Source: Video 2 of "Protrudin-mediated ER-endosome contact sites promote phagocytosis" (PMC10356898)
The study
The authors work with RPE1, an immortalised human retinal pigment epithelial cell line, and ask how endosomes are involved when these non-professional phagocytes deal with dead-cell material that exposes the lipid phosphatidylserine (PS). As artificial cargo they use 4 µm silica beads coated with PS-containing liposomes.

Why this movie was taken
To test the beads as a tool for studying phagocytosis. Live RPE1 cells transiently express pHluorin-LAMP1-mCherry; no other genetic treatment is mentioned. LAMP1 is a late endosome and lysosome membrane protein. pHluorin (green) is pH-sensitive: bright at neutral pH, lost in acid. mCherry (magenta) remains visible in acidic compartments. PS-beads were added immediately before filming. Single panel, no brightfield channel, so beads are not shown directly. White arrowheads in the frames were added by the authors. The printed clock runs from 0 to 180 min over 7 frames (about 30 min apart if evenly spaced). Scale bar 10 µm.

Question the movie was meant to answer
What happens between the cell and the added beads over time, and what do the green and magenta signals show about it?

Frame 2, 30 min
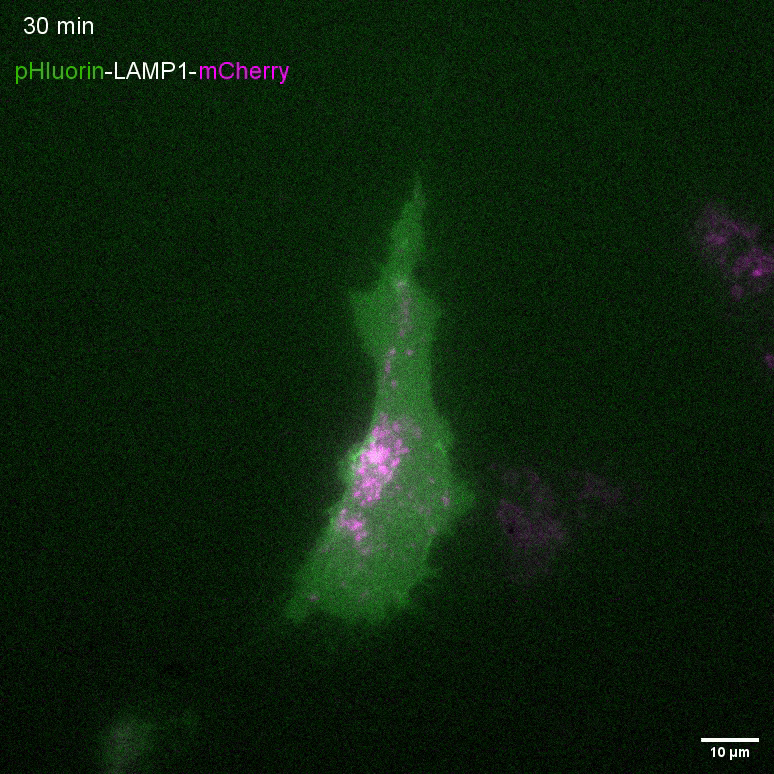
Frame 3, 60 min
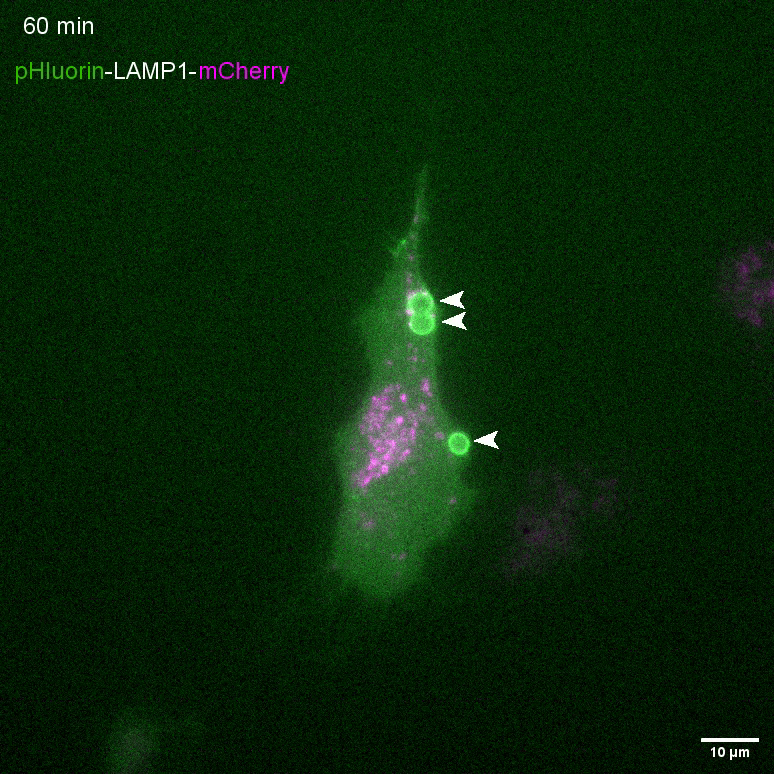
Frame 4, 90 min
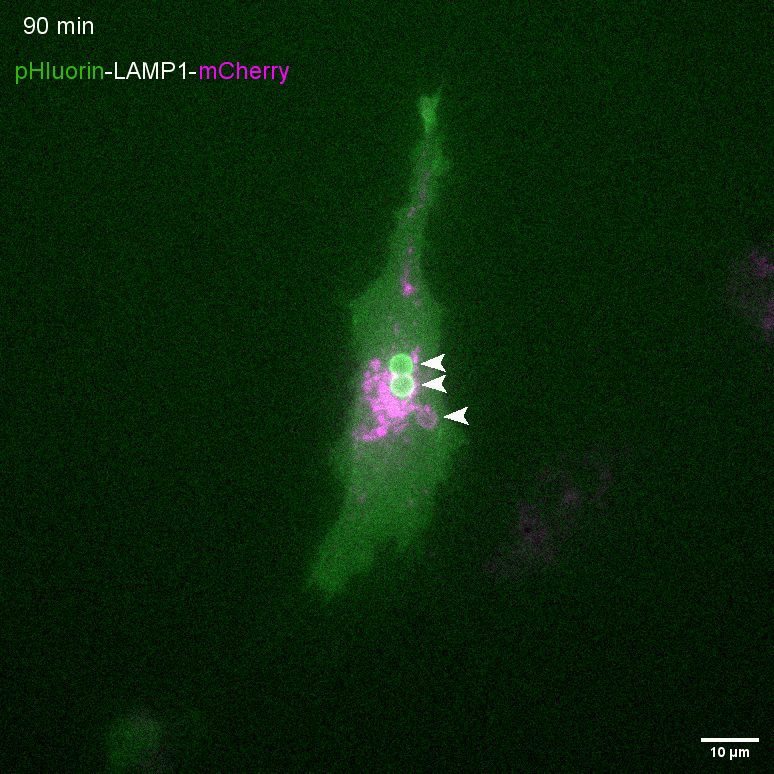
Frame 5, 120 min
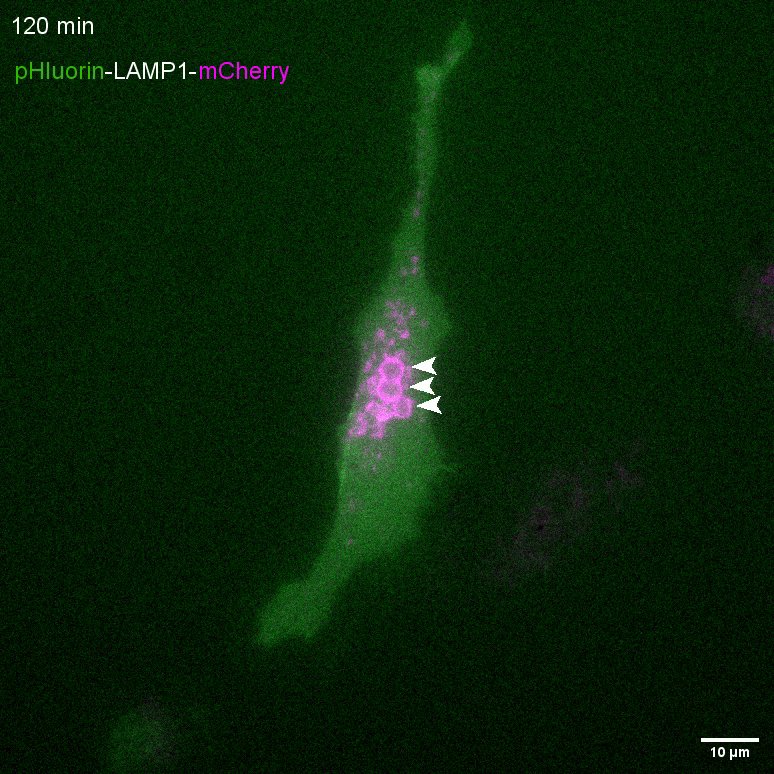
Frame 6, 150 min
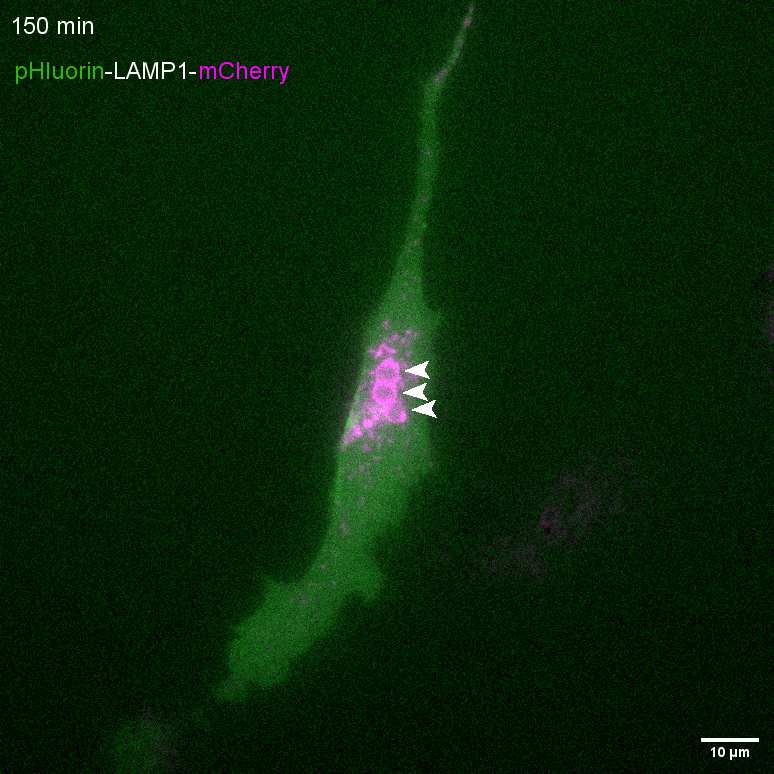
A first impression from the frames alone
Acidification order does not follow lysosome proximity or the visible mCherry-LAMP1 load. Seen: at 90 min the flank phagosome has lost pHluorin although its mCherry rim is thin and weak. The pair lies in or against the dense lysosome cluster and keeps bright pHluorin, and its inner member already has a strong mCherry-rich rim. All three lack pHluorin at 120 min. Known: V-ATPase can acidify phagosomes before full lysosome fusion. Inference: sealing time, leak, or an independent V-ATPase supply, rather than lysosome contact or LAMP1 amount, may set the clock. The pair may be delayed because two touching beads are harder to seal.

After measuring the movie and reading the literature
Three swallowed beads acidify at different times
In the one cell filmed, one of three swallowed beads turned acidic by 90 minutes and the other two, which touch each other, by 120 minutes, but pictures every half hour cannot tell whether lysosome closeness, lysosomal protein or simply time of closure set that order.

The decisive test, when each bead was sealed from the outside, cannot be run: there is no quencher or sealing marker, frames are 30 min apart, and the sample is one cell with three beads and two or three independent events.

pHluorin lies on the luminal side of LAMP1 and mCherry on the cytosolic side (established knowledge). An open cup or fresh phagosome therefore has a green rim; an acidified one keeps magenta.

The timing is real for 3 of 3 beads. All have green rims at 60 min. At 90 min the flank bead's green ring contrast has fallen from 79.6 to 7.6 while the touching pair is unchanged (45.8 to 46.1 and 45.8 to 43.8); at 120 min none has a green ring. Shifting the measurement by a pixel changes nothing. A faint flank remainder, above 99.95% of random positions, means nearly rather than provably complete quenching. Cell green is stable and the flank magenta rim is in focus. Supplementary Fig. 5A shows the same order with brightfield beads.

The comparison with lysosomes does not hold up. In raw magenta the flank is weaker than only one pair bead (131 against 131 and 190). Subtracting the outside ranks the flank highest; subtracting the inside ranks it lowest; pixel shifts make the ranges overlap. Load cannot be ordered. Proximity is mixed. At 60 min, before acidifying, the flank was nearest to the main lysosome cluster (4.6 um against 9.7 and 12.9). Yet single magenta spots were as close or closer to the pair, and at 90 min the pair's distances to the cluster centroid were shorter (3.7 and 6.5 against 7.4 um) in a single z section. So neither dependence on proximity nor independence from it is shown.

The simplest account, inferred, is unequal sealing time. In other epithelial cells acidification follows internalisation by about 4 min, long before lysosome fusion. The lag here could be a minute or nearly an hour. Against it, the pair's 11 um move towards the cell centre suggests that it was already inside. A leak, a different pump supply or slow sealing of a doublet remain possible and untested. Magenta rises on all three beads from 90 to 120 min at the fitted centres, but robustly on only one, so the order of LAMP1 gain and acidification is also open.

The paper shows this staggering without discussing it. Broad variation in acidification between phagosomes of one cell is published for macrophages. What is left is one RPE1 example of a known kind; the other movie cannot test it. Low score.

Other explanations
1. Lysosome proximity does set the order (about 15%, may combine with sealing). FOR: flank nearest to the main cluster at 60 min. AGAINST: individual magenta spots lie on or beside the pair at 60 min and are no nearer to the flank; at 90 min the pair's centroid distance is shorter while it is still green.
2. Leak, buffering or independent pump supply, rather than lysosome contact or LAMP1 (the first reader; about 10%). FOR: pair neutral amid lysosomes at 90 min; flank magenta at fitted centres 32.0 then 33.1 while green fell. AGAINST: the flank figure carries an uncertainty of 17.5-32.0 and 16.8-38.4 and possible green-to-magenta bleed-through at 60 min, so a gain could be hidden; no pump marker, no inhibitor.
3. Doublet slower to seal (about 10-15%, a special case inside the main account). FOR: both pair beads changed in the same interval. AGAINST: one doublet against one single bead; no sealing marker.
4. Focus, bleaching or compression artefact for the green order: under 3%. Overlap in z is a serious concern for proximity and load: one section, z = 5 of 7, is shown.

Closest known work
Nearest: PMC9512794 (opened), macrophages: acidification rates vary broadly between phagosomes of the same cell and correlate with transport velocity; 6 of 40 phagosomes looked perinuclear in 2D yet fused slowly with lysosomes, which the authors suggest may be projection. Same: within-cell asynchrony, imperfect link to apparent position. Differs: macrophages, 1 um particles, dense time sampling.
PMC2699028 (opened), MDCK and Caco-2: internalisation 23-32 min, acidification 3.5-4 min later, endosome/lysosome fusion 74-120 min after internalisation. Same: non-professional phagocytes; acidification before lysosome fusion. Differs: InlA beads, LysoTracker, no LAMP1, no position or doublet analysis.
PMC10356898 (source, opened): shows the staggering without discussing it.
PMC2796722 (not opened, abstract opening only): V-ATPase reaches phagosomes with endosomes.
Left as new: only that the same kind of staggering is seen in 1 RPE1 cell with PS-beads.

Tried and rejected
Bleaching, defocus and noise as causes of green loss: rejected. mCherry ranking: three definitions disagree and 1 px shifts overlap; dropped. Edge distance at 90 min: saturates at the mask floor; dropped. Nearest-spot distance at 60 min: does not support the cluster-distance order. One versus two compartments in the pair by axis profile: inconclusive. Bleed-through from a filopodium: 22 pixels, confounded by real reporter there. Earlier statement that the flank's green remainder is inside the null: withdrawn, it exceeds 99.95% of 2,000 positions. Video 1: no pH reporter. Searches found no paired-bead result; limited to open-access titles and abstracts.

